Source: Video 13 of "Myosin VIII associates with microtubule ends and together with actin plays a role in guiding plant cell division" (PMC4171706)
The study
The authors use live imaging and genetics, mainly in protonemal filaments of the moss Physcomitrella patens, to ask how actin and class VIII myosins contribute to plant cell division. Plant cells divide with the phragmoplast, a structure of microtubules and actin filaments that builds the new cell plate. Moss protonemal cells divide without a preprophase band.

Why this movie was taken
To follow For2A, a class II formin that nucleates actin filaments, relative to microtubules in a dividing cell. It shows one protonemal apical cell expressing For2A-GFP (green) and mCherry-tubulin (red, microtubules); overlap looks yellow to orange. No drug treatment is mentioned. Single panel, single focal plane, laser scanning confocal; one frame every 5 s, 31 frames, printed clock 0 to 150 sec. Scale bar 5 µm. For other movies in the paper, the authors note that large globular structures are chloroplasts that autofluoresce in the GFP channel; this probably applies here too.

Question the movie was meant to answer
Where is For2A-GFP relative to the microtubules as the cell divides, and does this change over time?

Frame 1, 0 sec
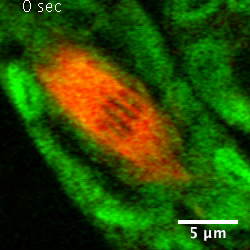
This moss apical cell is in mitosis, probably at metaphase or the start of anaphase. Its microtubules form a barrel-shaped spindle about 15 µm long, without centrosomes, as in other land plant cells of this kind. Mid-spindle, tubulin is interrupted by dark gaps running parallel to the spindle axis. These are probably unlabelled chromosomes excluding tubulin, with microtubule bundles passing between them; with no DNA marker, the exact stage is uncertain.

Normally, once the chromatids separate, microtubules between the two sets reorganise into a phragmoplast, two opposed arrays that guide vesicles to the midplane, where they fuse into a cell plate that expands toward the side walls. Actin filaments join this structure. Because these cells lack a preprophase band, actin and class VIII myosin are candidates for guiding the plate. For2A nucleates actin filaments, so its position could indicate where new filaments are made.

For2A-GFP signal overlaps tubulin through much of the spindle, extends into a thin surrounding rim, and shows no band across the midplane. This suggests a diffuse or spindle-associated pool, though one merged image cannot separate these. The brighter elongated bodies along the cell's edges are probably autofluorescent chloroplasts excluded from the spindle, and should not be counted as formin.

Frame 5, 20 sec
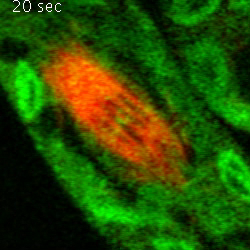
The sister chromatids are probably starting to separate, which would place the start of anaphase within this interval. Up to 10 s, the mid-spindle tubulin gaps coincide with one zone about 2 µm wide that is also poor in For2A-GFP, as expected if aligned chromosomes exclude both proteins. At 15 s For2A rises at the centre of this zone, and by 20 s two For2A-poor zones about 3 µm apart flank a small For2A patch at the midplane, while the tubulin gaps begin to lengthen along the spindle axis. One excluding zone splitting in two along the axis supports chromatid separation better than noise or a focus shift, although DNA is unlabelled.

The patch is most simply cytoplasmic formin entering the space the chromatids leave. Early recruitment to the future division plane is possible, but For2A does not yet form a band.

The spindle's overall length stays near 15–16 µm, so the chromatids seem to part within a spindle whose poles are not moving apart. Thin tubulin-containing strands are now clearer along one flank, outside the main body, and probably are peripheral microtubules entering the focal plane or growing.

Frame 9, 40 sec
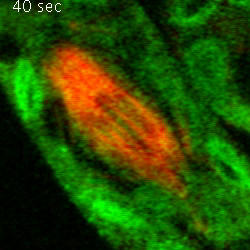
The spindle is probably in early anaphase, with sister chromatids drawing apart and parallel interzonal microtubule bundles appearing between them. The two For2A-poor zones, probably the chromatids, move from about 3.5 µm apart at 25 s to nearly 5 µm at 40 s, both shifting poleward. Between them, long tubulin bundles run along the spindle axis, separated by narrow tubulin-poor lanes that become clearer and longer. For2A is present in these lanes, so they are spaces between bundles that cytoplasmic proteins can enter, unlike the zones at their ends.

For2A-GFP at the midplane stays at about the level it had at 20 s while the region it occupies widens. That fits formin filling the growing space between chromatids and weakens the idea that the patch at 20 s was early recruitment. No midplane band has formed.

The fainter pole, tapered from the start, draws to a finer tip by 30–40 s, and from 35 s a thin tubulin-containing strand is clear beyond it. Microtubules are probably converging there, with some reaching outward, but a tilting spindle entering the focal plane could look the same. Overall length hardly changes, so spindle elongation is not established.

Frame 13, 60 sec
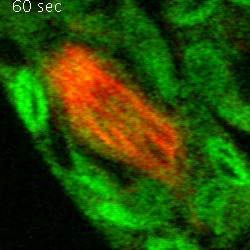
The spindle is probably well into anaphase, with sister chromatids drawing apart and the interzone between them filling with cytoplasm. The clearest support is at the ends of the interzone, where the areas poor in For2A-GFP separate from about 5 µm at 40 s to about 7 µm at 60 s, shifting toward both poles by similar distances. Chromatids would exclude formin and move this way, though there is no DNA marker. On the broad-pole side, the solid tubulin between this area and the pole becomes shorter while the pole stays in place, as expected when kinetochore fibres shorten.

Between them, the narrow lanes give way to a broader region of mixed For2A-GFP and weaker tubulin, crossed by a few strong microtubule bundles. For2A is spread along this interzone with no midplane band, which still fits passive entry better than targeted recruitment.

The sharply tapered pole did not last: its tubulin fades from about 50 s, leaving a blunter end with only faint strands beyond. Its microtubules may also be depolymerising, but a tilt out of focus could do the same.

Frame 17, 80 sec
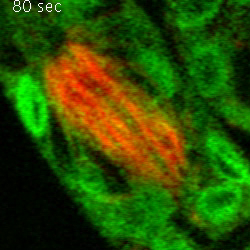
The spindle is probably in mid to late anaphase, its interzonal microtubules becoming more continuous bundles along the axis as chromatids move poleward. By 80 s several tubulin bundles run almost the length of the spindle, separated by thin lanes of For2A-GFP. Near the broad pole, the area poor in For2A-GFP has shifted poleward and split into two patches with weak tubulin around them, as expected if chromatids sit there.

The opposite end is less clear: the For2A-poor area seen there at 60 s loses its contrast by 75–80 s, leaving only smaller patches nearer that pole. Because it had moved steadily away from the midplane, it was probably a set of chromatids that has since spread out or left the focal plane, rather than a space between bundles.

The broad pole has lost its solid tubulin cap, which shortened toward a pole that stayed in place, and now looks forked. Kinetochore-fibre shortening would do this, although neighbouring chloroplasts also changed appearance, so focus may have shifted.

For2A is broadly raised through the interzone but still forms no midplane band, and no phragmoplast midline is recognisable in the tubulin. Formin accumulation therefore does not visibly precede this interzonal bundling.

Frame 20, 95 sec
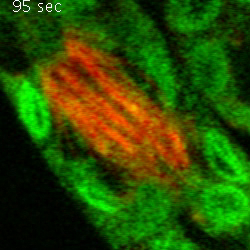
The cell is probably in late anaphase, with one set of chromatids nearing its pole while the microtubules left behind consolidate into an interzonal array. Near the broad pole, the two areas poor in For2A-GFP move steadily poleward and by 95 s lie almost at the spindle's end, with little tubulin beyond them. Shortening kinetochore fibres would produce this; the tubulin at the corners, which keeps the end forked, may be non-kinetochore microtubules flanking the chromatids. The coordinated shift of both patches makes a focus change alone less likely, but movement at the opposite end remains unclear.

Behind these patches, tubulin bundles extend through the midzone, separated by a persistent lane containing some For2A-GFP. By 95 s two small spots with more overlap sit on opposite flanks near mid-spindle, roughly in line across it. They could be the first formin at the future division plane, but they are not joined and could be noise. For2A still forms no continuous band, and tubulin shows no phragmoplast midline.

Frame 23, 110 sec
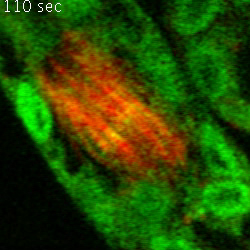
The cell is probably passing from late anaphase to early phragmoplast assembly, and For2A may now be starting to gather at the future division plane. From 100 s, patches where For2A-GFP overlaps tubulin more strongly recur in the midzone, first near its centre and then also toward one flank. By 110 s they form a broken row roughly perpendicular to the spindle axis. Recurrence across several frames makes noise less likely for the paired spots at 95 s, and a row crossing the bundles is harder to explain by cytoplasm passively filling lanes between them. It is still patchy, so recruitment is only tentative.

Tubulin meanwhile weakens toward the broad pole, where the For2A-poor areas now lie at the very end, while strong bundles remain in the midzone. Pole microtubules are probably depolymerising as interzonal ones persist or grow. Tubulin still shows no clear midline gap, so if this row is real, For2A begins to concentrate before two separate phragmoplast arrays can be recognised. Whether it is nucleating actin there cannot be seen.

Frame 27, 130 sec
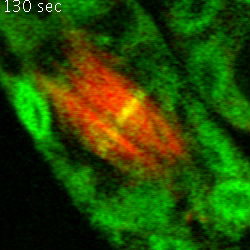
For2A is now being recruited to the future division plane, turning the tentative row at 110 s into a real structure. On one flank, a For2A-GFP patch strengthens at 115 s, becomes a short bar by 125 s, and by 130 s is a narrow band crossing the bundles at right angles over about half the array's width. On the other flank, For2A remains patchy, roughly in line with the band, so assembly is uneven, at least in this plane. Concentration within 15–20 s suggests capture of existing formin rather than new synthesis.

Tubulin remains strong within the band, with no clear midline gap, so For2A probably gathers where microtubules from the two halves overlap. It could nucleate actin there to help organise the early phragmoplast, though actin is unseen.

Toward the broad pole, tubulin recedes to two flanking prongs around a growing area poor in both proteins, probably the separated chromatids, as microtubules consolidate in the midzone.

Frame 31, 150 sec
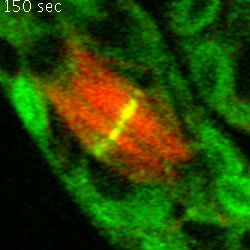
The cell is now assembling a recognisable early phragmoplast, with For2A gathered into one narrow band across its midplane. At 135 s the For2A-GFP band on the first flank brightens and lengthens inward, while separate patches sharpen in line with it on the other. By 140 s these join, and by 145–150 s the band, under 1 µm thick, spans most of the array's width, about 6 µm, still weaker at the second flank. Separate patches joining suggests that For2A is captured locally at several sites, probably where microtubules from the two halves meet, rather than spreading from one edge.

Tubulin fills a dense array on both sides of the band, still stronger on the broad-pole side, and the array keeps a length of about 13 µm, so it is no longer visibly losing its polar ends. Within the band tubulin shows no midline gap and is, if anything, slightly stronger than just beside it, as expected if microtubules from the two halves overlap there.

For2A thus changes from diffuse to concentrated at the midplane as the phragmoplast forms, well placed to nucleate actin for cell-plate assembly. Neither actin nor the plate itself is labelled here.

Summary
Land plant cells build a new cell plate between separating chromosomes using a phragmoplast, made of microtubules and actin. For2A, an actin-nucleating formin, can show where filaments might form. At 0 sec this moss cell has a barrel-shaped spindle, with For2A overlapping it diffusely but sparse around the mid-spindle tubulin gaps, probably aligned chromosomes. From 15–20 sec this For2A-poor zone splits in two. The halves, probably chromatids, move apart from about 3 µm at 20 sec to 7 µm at 60 sec, while For2A fills the space between them and tubulin there resolves into long bundles. One zone reaches the broad pole by about 110 sec, as tubulin recedes there; the other becomes indistinct after 75 sec. DNA is unlabelled. Patches of For2A recur at mid-spindle from 95 to 110 sec, strengthen into a partial band by 130 sec and join into a band across most of the array by 140–150 sec. Local capture of existing formin probably explains this speed. Actin and the cell plate are not labelled.

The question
For2A changes from a diffuse pool overlapping the spindle to a narrow band perpendicular to the microtubules at their midplane. The movie answers this clearly for this one cell and plane. Frames at 0, 40 and 80 sec show no band; 95–110 sec show tentative patches; 130 and 150 sec show the band forming and then spanning most of the array, with tubulin on both sides. Concentration therefore begins roughly 80 sec after the chromatids appear to part. The early pool is only partly resolved: For2A enters spaces between bundles, but spindle binding cannot be excluded. The movie ends before the phragmoplast expands, so it does not show whether For2A follows its edge, nor whether For2A nucleates actin there.

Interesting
1. For2A concentrates before tubulin shows a midline gap; tubulin is even slightly stronger at the band. For2A may recognise overlapping microtubules or early vesicles. In other work its PTEN domain binds phosphoinositides (PMC3817587), and moss cell plates form about 4 min after anaphase onset (PMC6433463), later than this band appears. I am fairly sure of the order, since Video 14, at a later stage and similar scale, does show a tubulin dip at the midline, though a very narrow gap could be missed. Imaging For2A with an overlap marker such as MAP65, and with a membrane dye, would test this.

2. The band assembles from separate patches, and at 150 sec its weaker end lies where tubulin is sparser. This fits capture along microtubules, but does not exclude binding to something else there, such as membrane. I am fairly sure of the patches but less sure of their cause, since focus could contribute. Fast z-stacks and brief microtubule depolymerisation as the band forms would help.

3. The spindle stays about 15–16 µm long while the probable chromatids separate, and the solid tubulin at the broad pole shortens ahead of one set. The array then shortens to about 13 µm between 100 and 125 sec. Chromatids may therefore separate mainly by kinetochore-fibre shortening, as described in other plant spindles (PMC5371999), before polar microtubules are lost. Confidence is moderate in one plane without DNA. A histone marker with three-dimensional pole tracking would measure both movements.

